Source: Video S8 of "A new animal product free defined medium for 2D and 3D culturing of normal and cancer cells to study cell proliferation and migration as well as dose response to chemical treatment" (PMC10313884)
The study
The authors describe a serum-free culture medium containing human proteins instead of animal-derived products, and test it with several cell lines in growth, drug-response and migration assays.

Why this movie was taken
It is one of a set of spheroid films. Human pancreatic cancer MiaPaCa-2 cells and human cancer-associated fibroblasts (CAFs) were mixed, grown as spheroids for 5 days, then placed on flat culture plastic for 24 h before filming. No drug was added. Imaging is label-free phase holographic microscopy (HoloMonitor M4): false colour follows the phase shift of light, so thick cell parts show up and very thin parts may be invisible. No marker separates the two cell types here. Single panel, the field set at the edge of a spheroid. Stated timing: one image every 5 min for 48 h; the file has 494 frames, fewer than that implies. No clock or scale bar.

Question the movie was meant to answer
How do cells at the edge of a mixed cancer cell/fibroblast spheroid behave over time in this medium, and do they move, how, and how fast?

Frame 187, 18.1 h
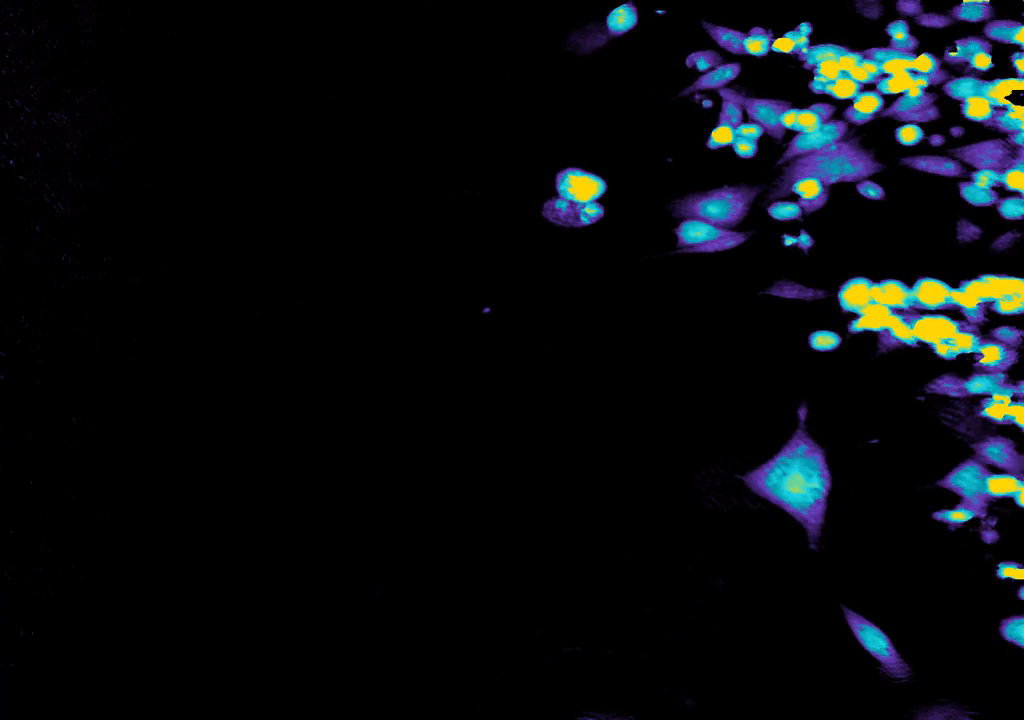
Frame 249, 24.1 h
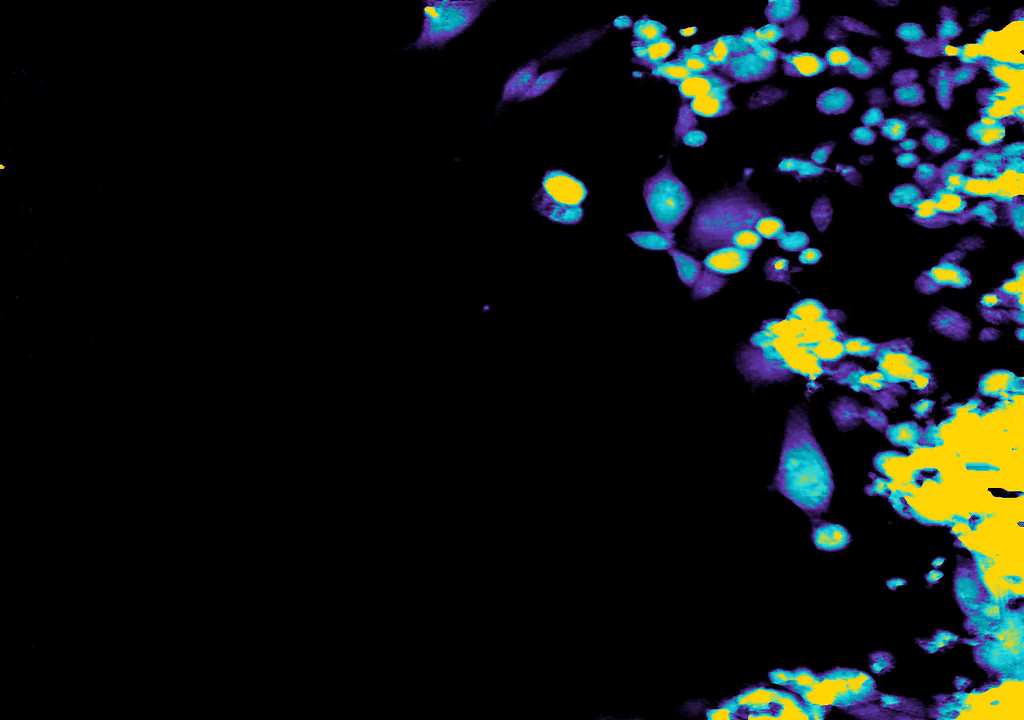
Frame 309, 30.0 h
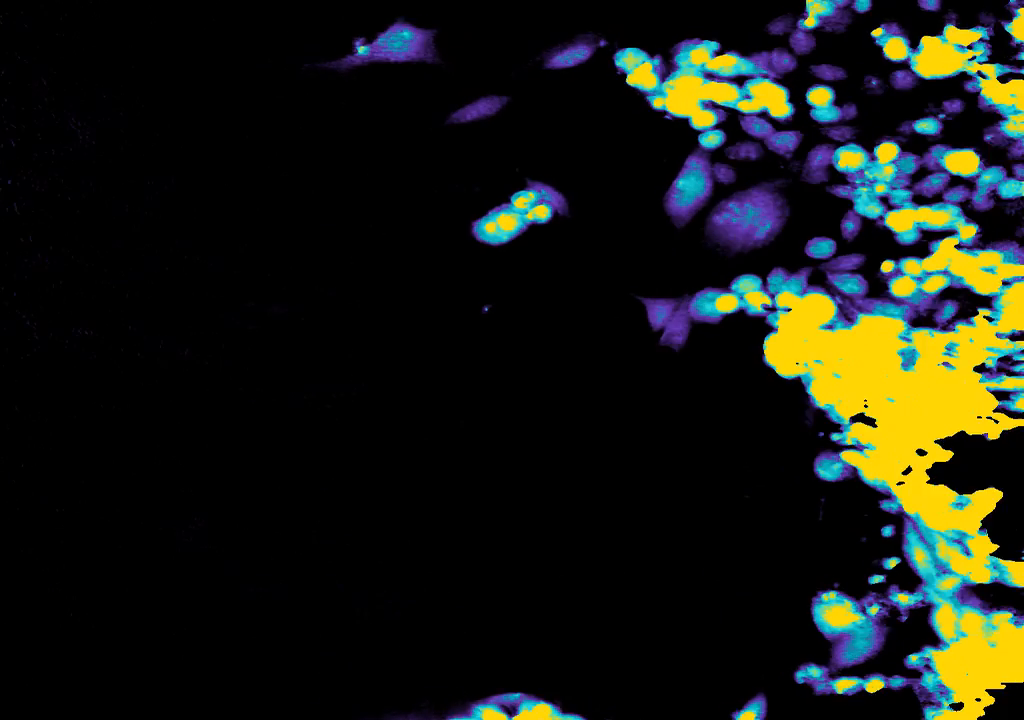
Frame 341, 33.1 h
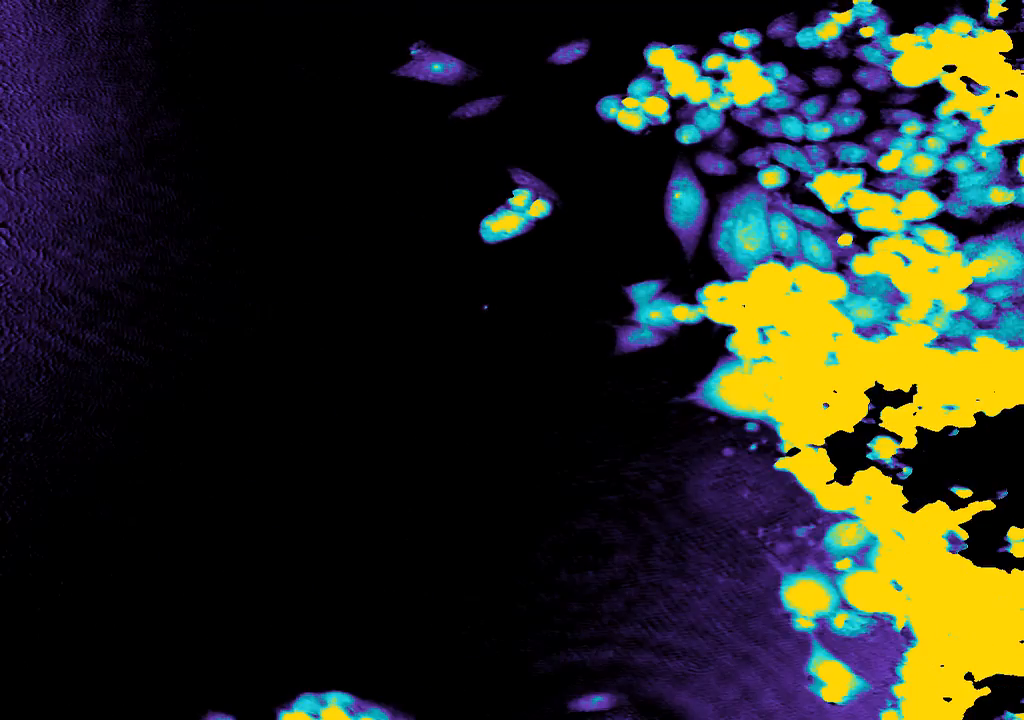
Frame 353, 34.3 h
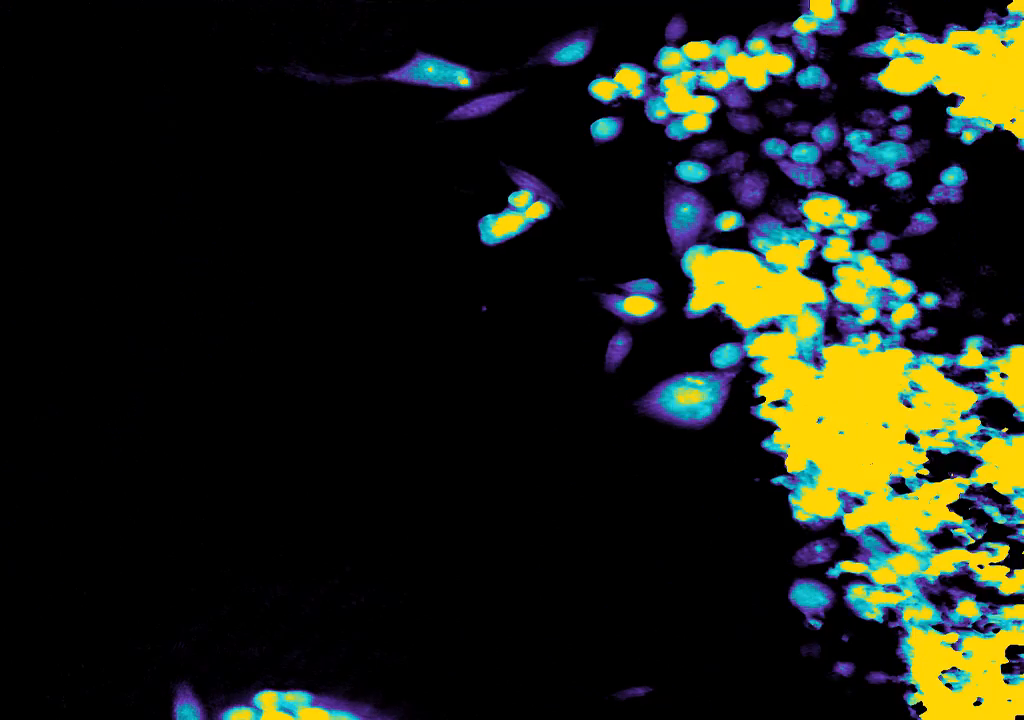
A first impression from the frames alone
Small bodies and short streaks stay on ground that very large cells have just crossed. A short thin streak lies at about 16.5-18.1 h close to where the first giant cell sat at 12-13.6 h. Several dots and short streaks are visible at about 37-42.5 h between the second big cell and the rim, on ground it had just crossed, and they lag behind it. Broken retraction fibres are the simple explanation. Migrasomes (vesicles left on retraction fibres) are a speculative alternative; debris from the rim is another. Such remnants could also mark the path used later by the spindle cells.

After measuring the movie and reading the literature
One "left-behind" streak appears pulled back in
Of three thin streaks seen behind two very large crawling cells, one seems to be pulled back into its cell after about two and a half hours, the other two are less clear, and most of the small dots nearby look like ordinary debris beside the cells' path.

Tests first that could not be done or failed: membrane continuity and migrasome identity need markers; the count of dots on untouched plastic was swamped, probably by background noise (4872 of 6572 detections); and the search of other films was too unspecific to count as a negative.

What remains is three streak events behind two large cells in one movie. One of three can be followed from birth to disappearance. Streak 1 grows from the right corner of the first large cell at frames 156-158. From frame 164 it looks isolated and, measured against a fixed speck, holds its place until frame 177. It then slides toward the cell. At frame 193 a bud sits on the cell's flank and the streak has gone; nothing remains on the plastic. The simplest reading is a fibre whose link is too thin to see and which the cell takes back. The last step is a jump of about 40-45 pixels in one frame, so the merger is inferred.

The other two are weaker. At the second cell a beaded strand is visible at frame 376 only, followed by a bleb at the same corner. Streak 2 starts at that cell's rear corner, with thin links in several frames. Its measured centre first moves away from the cell, by about 20 pixels, perhaps because the display shows more or less of it. It then moves about 50 pixels left and about 30 down, as the large cell does, but rests from about frame 419 to 450 while the cell goes on. It was never seen to merge. A broken fibre or another thin cell remains possible.

The dots are mostly off the measured path: 179 of 220 detections, about twice the density of those on it. Some lie below the cell early, and one by-eye series moves outward. But the path mask begins at frame 349 and misses thin tails, so the off-path share is overstated. Debris is likelier than a trail, not proven. Nothing here identifies migrasomes.

The display floor jumps between frames, making objects blink, so apparent detachment is unreliable.

The paper's relevant text, Fig. 5 and the supplement passages read do not mention these structures, though the paper warns that thin cytoplasm is invisible. The nearest paper opened, PMC9950420, reports swellings on retraction fibres that can shrink back. Here the streaks are real, "stay" fails for streak 1 and is only partly true for streak 2, and the main value is a caution about counting fragments in label-free films.

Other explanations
(1) Broken fibre left on the plastic: streak 1 about 12% (it could have faded, with the bud coincidental); streak 2 about 20%, since it rests near one place f419-450.
(2) Another very thin flat cell, of which only streak 2 and dots show: about 25% for streak 2. A faint sheet with concave edges is seen f418-419 and f444, and a thin cell at f455; but background is raised in those frames.
(3) Debris from the rim: most likely for dots; under 5% for streaks 1 and 2, born at a tail corner.
(4) Migrasomes: no marker, insufficient resolution. Not shown; cannot be excluded for dots on or near the path. About 10%.
(5) Display artefact: explains blinking and some apparent changes of length; under 5% for the objects themselves, which recur at consistent places.

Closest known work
Nearest paper opened: PMC9950420 (passages): live NRK cells form swellings on retraction fibres, some shrinking back, others growing into migrasomes. Same: transient thickenings on rear fibres. Different: fluorescent, marked; passages read do not describe a seemingly separate streak taken into the cell. Abstract only, not opened: PMC11081009 (retraction fibres left behind the trailing edge), PMC10881163 (abrupt retraction of the fibroblast tail), PMC7463699 (holographic imaging of the fibroblast rear). Left as new: one label-free example at a spheroid edge, plus the caution about apparent fragments. Tail retraction itself is established knowledge.

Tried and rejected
Speck tracker first used the wrong window, redone in a check. First tracking of giant cell 2 failed, redone in a check. First cross-movie scan gave no output; the rerun is unspecific and unused. Far-plastic dot control swamped, probably by noise. Not tested: guidance of later spindle cells, membrane continuity, migrasome identity. No micrometre conversion: no scale bar.

